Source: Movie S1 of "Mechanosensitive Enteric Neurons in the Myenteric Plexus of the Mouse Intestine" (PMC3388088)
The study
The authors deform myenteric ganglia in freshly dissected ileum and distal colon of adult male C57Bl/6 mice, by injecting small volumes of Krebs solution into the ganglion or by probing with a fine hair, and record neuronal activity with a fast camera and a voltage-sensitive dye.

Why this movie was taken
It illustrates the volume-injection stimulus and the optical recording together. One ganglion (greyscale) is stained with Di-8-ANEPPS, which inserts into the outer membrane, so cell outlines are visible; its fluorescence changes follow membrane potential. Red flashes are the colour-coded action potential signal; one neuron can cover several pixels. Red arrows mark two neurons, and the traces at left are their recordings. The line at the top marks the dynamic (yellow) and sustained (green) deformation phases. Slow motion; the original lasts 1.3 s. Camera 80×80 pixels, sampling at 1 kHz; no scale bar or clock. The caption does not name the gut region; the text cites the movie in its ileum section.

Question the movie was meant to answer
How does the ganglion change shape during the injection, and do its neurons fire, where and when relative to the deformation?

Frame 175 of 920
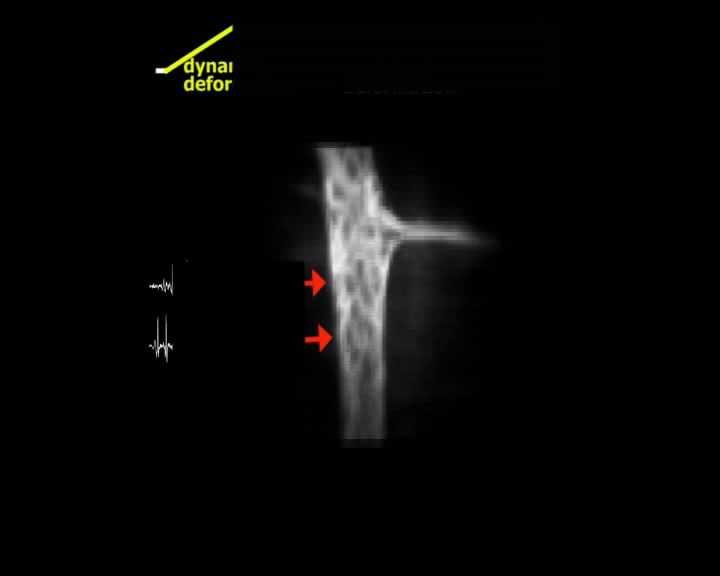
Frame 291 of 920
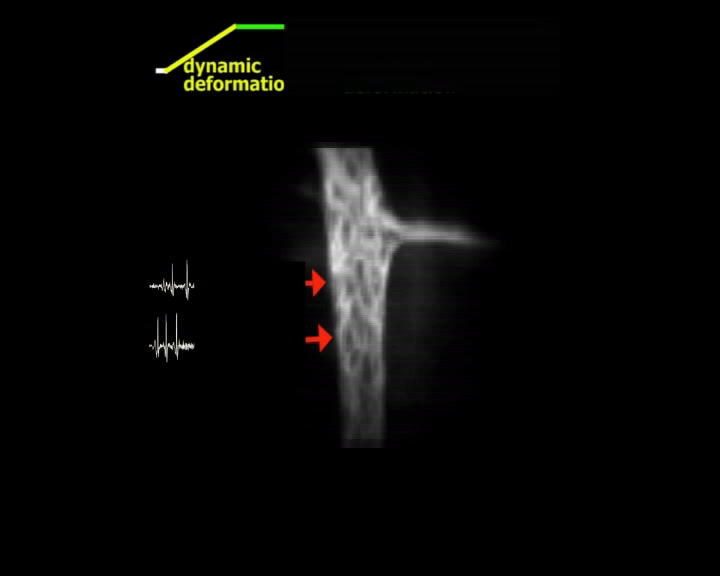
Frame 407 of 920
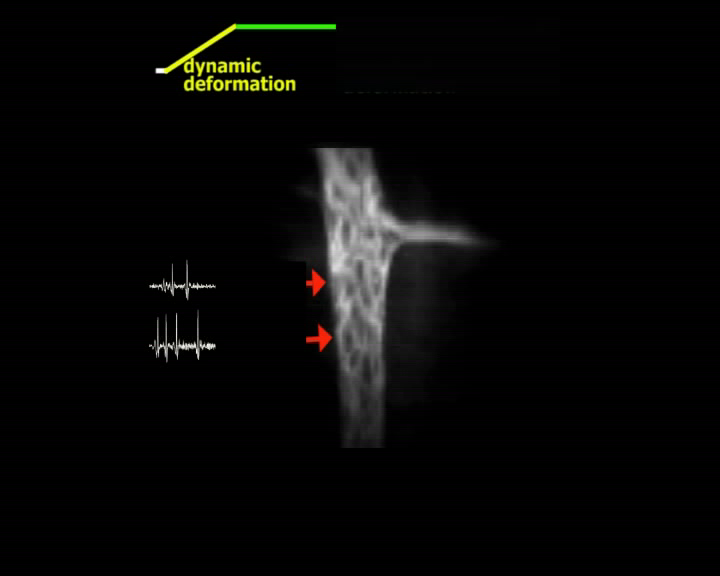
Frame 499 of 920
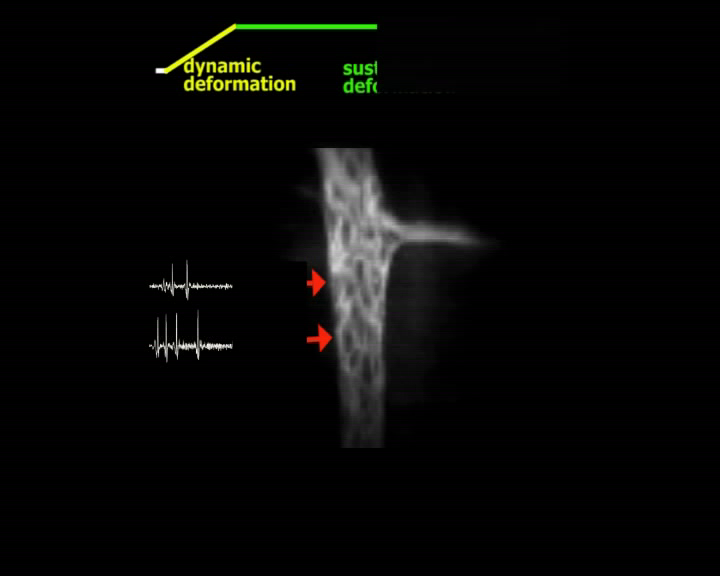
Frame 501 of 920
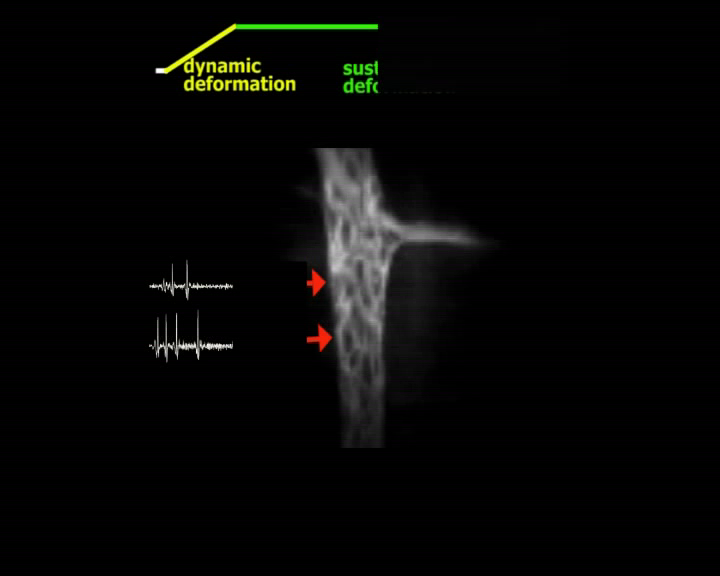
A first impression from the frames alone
Cells return almost to their resting arrangement while the marker still says deformation is held. Seen: cell outlines blurred at 158-184 are recognisable again by about 210, around the end of the marked ramp, and by 315-578 closely resemble the resting pattern. Inference: the cells may be largely unloaded early in the hold, by fluid spreading or elastic recoil. The later silence would then follow loss of stimulus, not adaptation of channels or excitability, and 'sustained deformation' might describe the protocol rather than the strain on these cells. A return of focus without release of tension, or a codec refresh, could look the same.

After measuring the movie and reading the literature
Cells' apparent recovery is a video cross-fade
In this one movie, the nerve cells that seem to return to their resting shape while the ganglion is still marked as deformed do so mainly because the video fades into a sharp still picture, so it cannot show when, or whether, the cells were unloaded.

What could not be tested comes first: there is one movie, one ganglion and no raw camera data, so the strain on cells during the hold is unmeasured.

The first reader saw neurons lose their outlines as fluid entered the ganglion and regain them while the marker still said deformation was held, and suspected unloading, which would make the later silence loss of stimulus rather than adaptation.

The on-screen return is real in the file: similarity to rest falls to 0.92 in mid ganglion and climbs to 0.98, smoothly across codec cycles. It is not good evidence about the tissue. The resting and final pictures sit at different places on the screen, and both borders are visible together in 221 of 221 decoded frames from 59 to 499 and in none before or after. From frame 211, the final picture's opacity, read from a border strip containing none of the cells analysed, matches the share of its cell detail within 0.06 in 145 of 145 frames in each of three regions. The layer beneath shows at most 0.12 recovery in 21 of 21 region-frames, whereas simulated recoveries of 25% and more were read correctly. From frame 501 the ganglion is one frozen picture while marker and traces run on (13 of 13 comparisons), so 420 of 920 file frames hold no motion information.

Some results go the other way. Before frame 211 the match is poor (16 of 76 mid-ganglion frames within 0.06). Late in the fade, a cruder recovery ratio rises in 25 of 150 low-region frames, where the layer is almost invisible. The two-image fit I first relied on cannot tell a fade from refocusing and is withdrawn. The control assumes return exactly to the resting position. Slight or displaced recovery therefore remains possible.

The onset survives: a front of lost detail climbs the ganglion early, in a layer that the resting and final pictures do not explain. Swelling or lifting out of focus is an inference.

The paper gives about 150 s for redistribution, though it cites this 1.3 s movie for the return of shape, and says firing declined with the decay in deformation. Against stimulus loss as the only cause of silence, a held hair evokes spikes on advance and again on retraction (Fig 1G), and in stomach, stacked injections without recovery still evoke firing (PMC4630284).

Seen: the composite and the freeze. Inferred: that editing made it. Untested: when the final still was taken, cell strain, and the cause of silence. Nothing biological is new; the movie should not be used to time relaxation. Score low.

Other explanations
1. Real unloading early in the hold (fluid spread, elastic recoil). About 5% as main cause. Against: at most 0.12 recovery in the layer, 21 of 21 region-frames. For: late ratios rise in the low region (25 of 150 frames) where the layer is faint; B resembles rest (affine correlation 0.985), so recovery before B was recorded is possible if B is a late frame.

2. Refocus without release of tension. About 2% for the displayed return, same evidence against. It would give an equally good two-image fit, so that fit does not help. Defocus or lift stays plausible for the initial loss of outlines (inference).

3. Codec refresh. Rejected: continuous change over many cycles.

4. Blur at 158-184 as only a double exposure of the resting and final pictures. Contributory, not sufficient: that pair explains R2 0.80-0.81 of mid and 0.81-0.84 of low cell detail at 157-183, so a different layer is present.

5. True axial stretch of the ganglion (apparent shifts 4, 7, 9 px). Mostly different picture placement; placement predicts about 2.6-8.3 px against 2.25-9.75 px measured (my arithmetic). The leftover of up to about 2 px is not explained but is under one camera pixel.

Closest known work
Nearest opened: PMC4630284 (passages). Same 400 ms injection, guinea pig stomach; sustained phase 120+/-60 s from slow redistribution; four injections stacked without recovery of shape still evoke similar firing, called resetting. Differs in species and organ; no cell-scale strain in the passages read.

PMC3388088 (source, opened): same movie; redistribution over minutes; no mention of compositing.

PMC4602087 (passages): review; rapidly adapting neurons stop firing even during sustained compression; forces on single cells cannot currently be quantified.

PMC4569744 (search abstract only, not opened): cultured myenteric neurons probed with a hair.

The 2009 guinea pig ileum paper was not in the open search.

What is left as new: nothing biological; only that this movie is a fade into a frozen still.

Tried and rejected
Two-image fit as proof of a fade: withdrawn, simulated refocus fits as well. Claim that opacity predicts detail within 0.03: widened to 0.06 after counting every frame. Rest detail divided by opacity as a recovery measure: unstable late, rises above its frame-183 value in 25 of 150 low-region frames; replaced by the three-component fit. Ganglion width by steepest edge: jumped between edges. Half-height widths: changes mostly 1-2 px, with failures at one row. Axial stretch: mostly picture placement. Display of the unmixed layer: still blurred at 271-301 but noisy and weight-dependent. Codec refresh rejected.

